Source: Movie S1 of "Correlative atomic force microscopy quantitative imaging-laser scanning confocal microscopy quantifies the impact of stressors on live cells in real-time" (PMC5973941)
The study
The authors combine atomic force microscopy in quantitative imaging mode (AFM-QI, a force curve at every pixel) with confocal microscopy to follow live bacterial, yeast and human cells, with and without the herbicide 2,4-D.

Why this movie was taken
It is part of the baseline description of E. coli without herbicide. The cells (by the text, parent strain WM1074, imaged by AFM-QI alone) are held on a Cell-Tak-coated coverslip under PBS (0.05 M in the movie legend; the methods say 0.01 M), at 30 °C. There is no fluorescent marker: a tip probes the surface from above. The single panel appears to be a height map, with brighter colour taken as higher; no colour scale is given. Images are 15.6 min apart, 11 frames, no printed clock. Each is built up by scanning, so parts of a frame are recorded at different times. Scale bar 1 µm. The first frame has a black border.

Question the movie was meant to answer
How do the shape, arrangement and surface of live E. coli cells change over time under these imaging conditions?

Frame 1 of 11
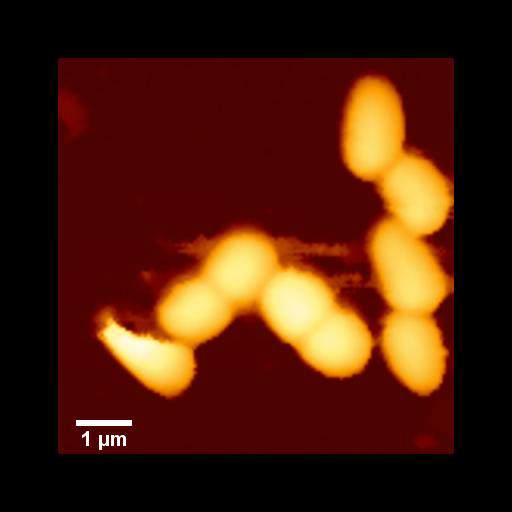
These are live E. coli, Gram-negative rods whose shape comes from a thin peptidoglycan wall, stretched by turgor and covered by a lipopolysaccharide-bearing outer membrane. In growing E. coli, rods lengthen along their sides, then FtsZ and its partners build a septum at mid-cell and two daughters separate. Here the cells sit in PBS, which supplies no carbon source, so any growth would have to draw on reserves, recycled material or nutrients carried over from the culture. In other work, E. coli switched to carbon-free medium stopped elongating within minutes, although longer cells still divided (PMC13639054). The experiment asks whether these cells keep their shape, attachment and surface while a tip repeatedly presses on them.

The cells start plump and turgid, with smooth, domed tops and no collapsed envelopes. Most are short ovals about 1.3–1.9 µm long, their apparent width somewhat inflated by the tip. Two central pairs are joined end to end across a shallow groove, as expected of late division, though height alone cannot show whether the septum is closed. Four more cells form a bent chain beside them, probably sisters still touching after division, though chance settling is possible.

The cell at the other end of the group has a ragged, cut-off flank, most likely because it is poorly anchored and shifted during the scan. Faint streaks beside the central cells could be loose surface material or appendages dragged by the tip.

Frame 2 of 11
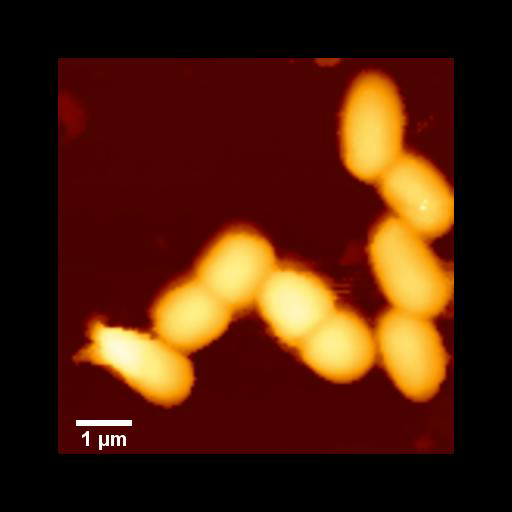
The cells may be lengthening slightly while keeping a turgid, smooth shape. The uppermost chain cell gains roughly 0.1 µm in length with almost no gain in width, and others, including the lowest chain cell, also reach a little further, while marks on the coverslip stay put. That pattern fits new wall being inserted along the sides better than a blunter tip, which should widen cells too, but one interval this small is not yet proof of growth. The grooves in both central pairs remain, and no cells visibly separate.

The end cell now shows both long sides, so its missing flank was not lost envelope, which supports the idea that it shifted during the scan. Its outer pole is still ragged and highest, probably because that end is lifted and moves under the tip. The streaks have mostly gone, as expected of loose material. Tiny raised specks on one chain cell could be adhering debris, a small surface bleb or a brief tip error.

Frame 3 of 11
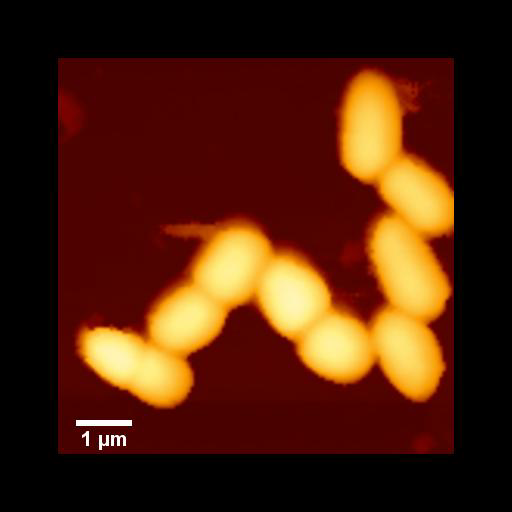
The central pairs look further along in division. In both, the domes sit about 0.1–0.2 µm farther apart and the side notches are deeper. The pair nearer the chain has also begun to bend: its upper cell lengthens and turns by roughly 15°, so it no longer lies straight in line with its sister. Septal wall building, followed by amidases splitting the shared peptidoglycan, would loosen the junction like this while the daughters stay turgid, although small shifts on the adhesive may contribute. The third chain cell also reaches further, supporting slow growth despite PBS, but the uppermost cell gains little.

The end cell now shows a smooth, whole outer pole, so its raggedness was not envelope damage; that end has probably settled onto the coverslip. It also has a clear mid-cell groove, so what I called one cell is a dividing cell or a joined pair. The constriction was probably hidden by tilt and motion rather than formed entirely within 16 minutes.

The specks are gone, so they were transient. A new low, flat streak by one central cell is probably loose material or appendages dragged by the tip.

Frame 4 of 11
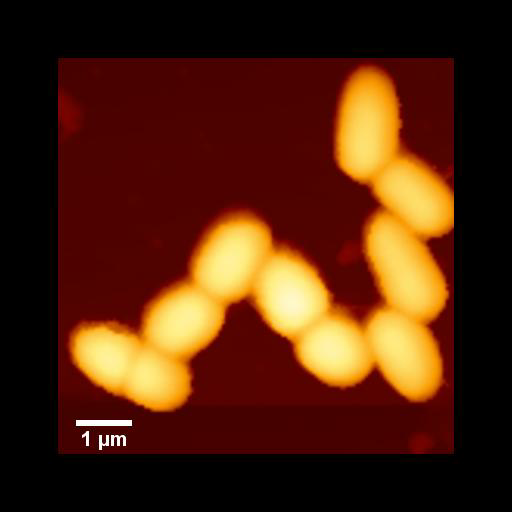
The group is still expanding by lengthening of individual cells, and all of them stay smooth and turgid. The upper cell of the central pair nearer the end pair pushes its free pole out by roughly 0.15 µm while its width and its junction with its sister barely change. The uppermost chain cell also gains a little length. Marks on the coverslip move only about 0.03–0.04 µm, so drift cannot account for this. Insertion of new side wall under turgor fits best, fed by reserves, recycled material or carried-over nutrients, although a cell tilting flatter would also look longer.

The end pair probably flattened further onto the adhesive: its outer half is broader and no longer stands out as highest, though its still-ragged flank suggests incomplete anchoring. Its two domes lie only about 0.05 µm farther apart across a clearer groove, which could mean septation advancing or simply a better view of it. No daughters have visibly separated. The streak by the central cell is gone, confirming that it was transient.

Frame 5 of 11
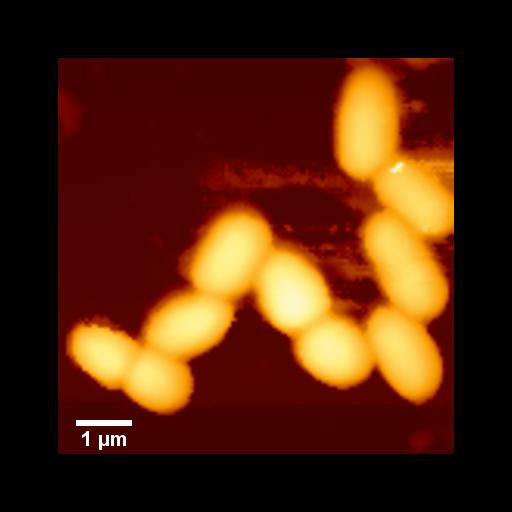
Division in the central pair nearer the end pair has probably passed from constriction to separation. Its lower daughter has swung around, so its inner pole now slips to one side of its sister's and the pair is kinked across a deeper notch. A rigid shared wall should resist such bending, so amidases have probably cut most of the septal peptidoglycan, letting turgor-rounded poles and growth pressure lever the daughters apart. A push from the tip could have helped. The end pair also has sharper notches and its halves are more misaligned, suggesting it is following; the other central pair hardly changes.

Around the chain, patchy streaks along the scan direction and a very high speck on the second cell suggest loose material, perhaps appendages, debris or a weakly held neighbour, since raised objects also appear at the upper edge. Lysis is unlikely to be the source among the visible cells, because all keep full, smooth domes.

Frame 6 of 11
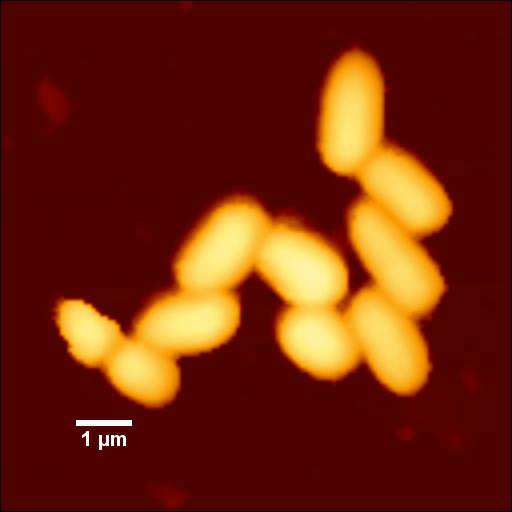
The second central pair, nearer the chain, has now probably reached separation too. Its upper daughter has pivoted about 20° and moved roughly 0.5 µm relative to the coverslip marks while its sister stays put, so the junction bends sharply, which an intact shared wall should resist. The other central pair kinks further as both daughters lengthen. The outermost end cell lifts away too, shifting about 0.25 µm from its sister across a narrower waist. The daughters still touch, perhaps through residual septal wall or adhesion alone.

Elongation continues: the uppermost, third and lowest chain cells gain roughly 0.15–0.2 µm with little widening, and the upper central daughters about 0.3 µm, which strengthens the case for side-wall growth. The combined gain is about twice that of a usual interval, but the scan area was enlarged here, so the true gap may not be 15.6 min. Crowding from growth probably drives the pivoting, with the tip possibly assisting.

The wider view adds only about 1 µm on each side and shows no neighbouring cells there, which fits one small clone without proving it. The vanished streaks, speck and edge objects were transient material or something that detached. The end cell's ragged outline again suggests weak anchoring.

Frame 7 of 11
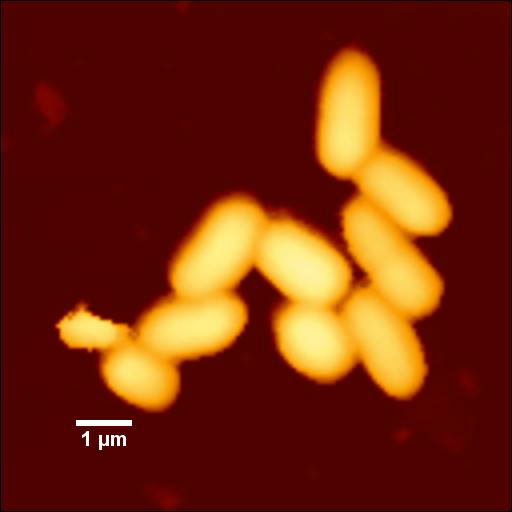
The outermost cell of the end pair has largely come free, so this pair has probably reached daughter separation as well. It has swung by tens of degrees about its inner end, leaving only a thin, ragged contact at the notch between its sister and the neighbouring central daughter, and its sister's inner pole is now rounded and smooth. Amidases cutting the last shared peptidoglycan would leave such a loose contact, and with so little adhesive hold the tip probably did much of the swinging. The cell's shrunken, jagged outline is better read as motion between scan lines than as shrinkage or lysis, though damage cannot be excluded until it is imaged whole.

The anchored cells stay smooth and turgid and keep lengthening. After allowing for about 0.07 µm of shared drift, the uppermost chain cell gains roughly 0.1 µm without widening. The lower daughter of the neighbouring central pair pushes its freed inner pole about 0.2 µm outward, probably by both growing and sliding past its sister. The third chain cell now shows a shallow dip near mid-body, hinted at in the two frames before, so it has probably begun to constrict. The last frame's larger gains look unusual, consistent with a longer gap there.

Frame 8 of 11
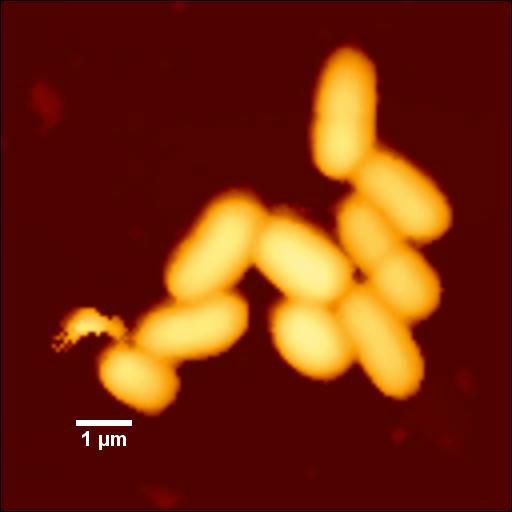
Two chain cells now clearly show divisions of their own. The uppermost cell, an almost smooth rod one frame ago, has a groove across its body near the middle, and the third cell's earlier shallow dip has more than doubled, already separating two domes. *E. coli* constricts its inner membrane, wall and outer membrane together, so such grooves probably mark FtsZ-guided septal wall synthesis. Tip-made dents would be unlikely to land near mid-cell in two cells. These are also the longest chain cells, about 2.4–2.5 µm, fitting division after elongation, while the shorter second and lowest cells lack a clear groove. Division alone would not prove they are well fed, because starved cells can finish a division, but here the cells are still lengthening as well.

The outermost end cell is still tethered to its neighbours but now appears as an arc with its lower side missing. Its rounded upper edge favours displacement mid-scan, though damage remains possible.

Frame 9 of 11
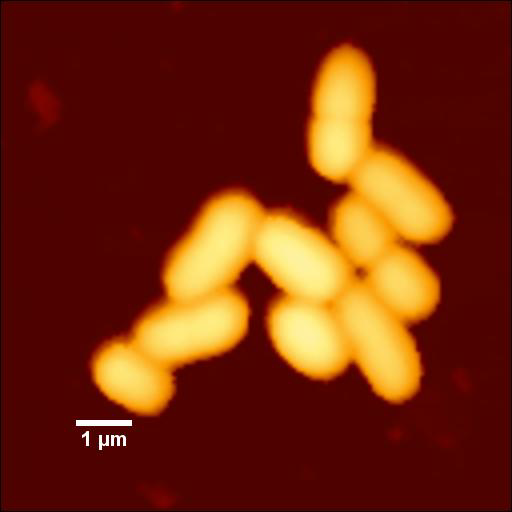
The third chain cell is completing its division. Its groove now cuts deep, leaving two rounded daughters with only a narrow contact, and the upper one has edged sideways. Inward growth of septal wall, with amidases splitting it to shape new poles, would produce this, although height alone cannot prove that the cytoplasms are sealed. By the nominal timing, this cell went from a shallow dip to near-separation in about 30 minutes. Carbon-starved E. coli can divide after elongation has stopped (PMC13639054), so it is the continued lengthening of neighbours, more than this division, that argues against full starvation. The uppermost cell follows more slowly: its mid-cell groove sharpens and its lower half steps slightly to one side, while the cell gains less than 0.1 µm. Faint waists may be starting in the second chain cell, in the longest central cell and, slightly deeper than there, in its lower sister.

The outermost end cell is gone, leaving no envelope remnant. Weak anchoring and a nearly severed junction make detachment likelier than lysis. Its sister keeps a full dome, shifting only slightly.

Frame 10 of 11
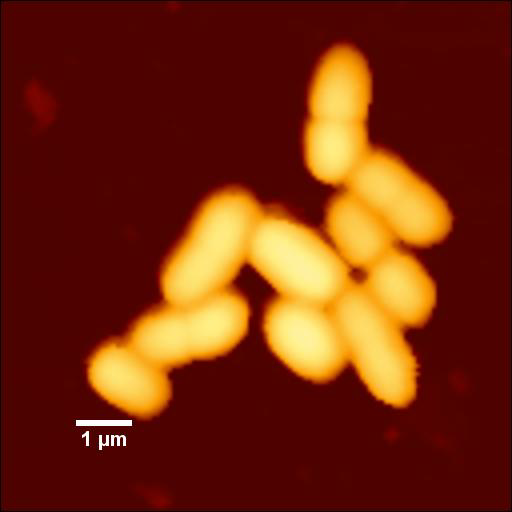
The lower daughter of the central pair nearer the end is now clearly dividing. Its faint waist of one frame ago has become a mid-cell groove between two domes, with a notched flank. Septal wall growth probably explains this, and cells pulling apart cannot, because it arises within one rod. This cell kinked away from its sister five frames ago, so in nominal time a clear new constriction followed that separation by about 80 minutes: some cells are entering a second round in PBS. Its longer sister's suspected waist hardly deepens, so sisters are not tightly synchronized.

The second chain cell has reached much the same stage, its mid-body dip now separating two low domes. The uppermost cell's notches sharpen without separation, while the third cell's daughters, still touching, diverge as the gap between them and their neighbours widens. All cells keep full domes.

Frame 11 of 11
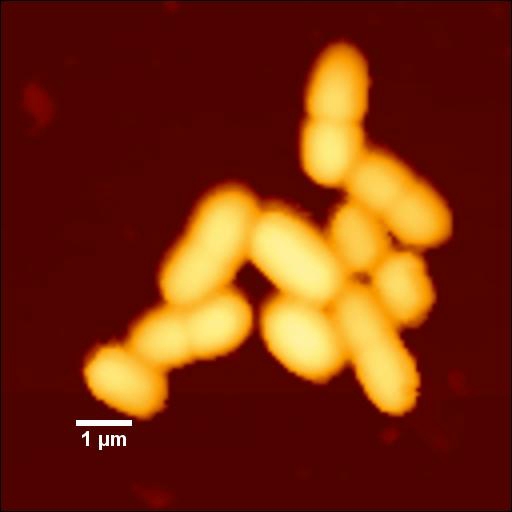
The second chain cell is now plainly dividing: its mid-body dip has deepened into a groove between two domes, with notched flanks, as expected if septal wall is growing inward. The longest central cell's suspected waist also looks firmer, with a distinct indentation on its outer flank, so it probably follows its already dividing sister by one or two frames. The uppermost cell is slower, still joined about 47 nominal minutes after its groove appeared. The lowest chain cell extends by roughly 0.1 µm beyond the small shared drift and gains a faint mid-body dip, not yet a definite septum.

The third cell's two daughters each turn by roughly 15°, and a gap opens between them and the second cell, though they still touch. Free daughters would pivot like this as growing neighbours push, with the tip possibly helping. Ragged edges on several cells more likely reflect tip contact or loose hold than damage, since every dome remains full. Over 156 nominal minutes, these cells elongated, divided asynchronously and mostly stayed attached, so repeated probing did not stop their cycle.

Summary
*E. coli* rods grow by inserting peptidoglycan along their sides under turgor. They divide when FtsZ-guided septal synthesis constricts mid-cell and amidases split the shared wall. These molecules are unlabelled here, so the mechanism is inferred from cell shape.

At 0 min the group held plump, short cells, including two joined central pairs. The end pair's division groove became clear at 31 min. Cells lengthened with little widening: the uppermost chain cell went from about 1.9 to 2.5 µm, and the summed footprint of seven well-tracked cells rose by roughly 55%. The pair nearer the chain began to bend at 31 min and kinked sharply at 78 min; the other kinked at 62 min, probably because daughters were separating. The outermost end cell shifted at 78 min, swung loose at 94 min and was gone by 125 min.

New constrictions did not start together. The third chain cell had a shallow dip by 94 min, a clear groove at 109 min and nearly separated daughters by 125 min. The uppermost cell's groove appeared at 109 min. A central daughter and the second chain cell showed faint waists at 125 min that became grooves by 140–156 min. Times are nominal, and the interval before 78 min, when the scan was enlarged and cells gained about twice the usual length, may be longer.

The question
The movie answers clearly for shape and arrangement, but only partly for surface. Cells elongate at nearly constant width (most clearly frames 2–7), then constrict and round into daughters (frames 7–11). Straight pairs bend, daughters slide past one another, and the group becomes more compact while mostly staying attached (frames 3, 5–7, 9 and 11). One weakly held cell is lost (frames 6–9); the authors describe it as becoming planktonic, though the frames show only its disappearance.

At this resolution, domes stay smooth and full, without lasting pits or collapse. Streaks and specks are transient, and ragged edges mostly suggest motion under the tip. Finer envelope texture and stiffness cannot be judged. Without unscanned cells, the movie shows that probing permits growth and division, not that it leaves them unaffected.

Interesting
1. Cells grow and divide for over two hours in nominally carbon-free buffer. This is unexpected, since E. coli switched to carbon-free medium stopped elongating within minutes, although longer cells still divided (PMC13639054). The divisions could be reductive, but the elongation suggests some usable nutrient: carried-over medium, material released from other cells, or reserves and recycled wall. I am confident of the growth, but not of its source. Extensive washing, glycogen-deficient mutants and unscanned controls would test this.

2. Neighbours differ in growth and division timing. The lowest chain cell reaches roughly 2.6 µm with only a faint dip, and the lower cell of the central pair nearer the chain stays short at about 1.8 µm, while a central daughter constricts at about 2.2–2.3 µm. The third chain cell goes from shallow dip to near-separation within about 31 min, whereas the uppermost is still joined 47 min after its groove appears. The differences are fairly certain, the cause is not; inherited size, reserves or adhesion could contribute. Tracking FtsZ and a nucleoid marker across many lineages would help.

3. Daughters pivot and slip sideways when they separate. Growth against adhesion may buckle a weakened junction, with tip force assisting. In E. coli microcolonies, stronger adhesion at old poles builds tension that rearranges daughters after division (PMC5856753), though Cell-Tak may change that pattern. The motion is clear, the mechanism moderately likely. Varying adhesive and tip force, and using amidase mutants, would separate these.

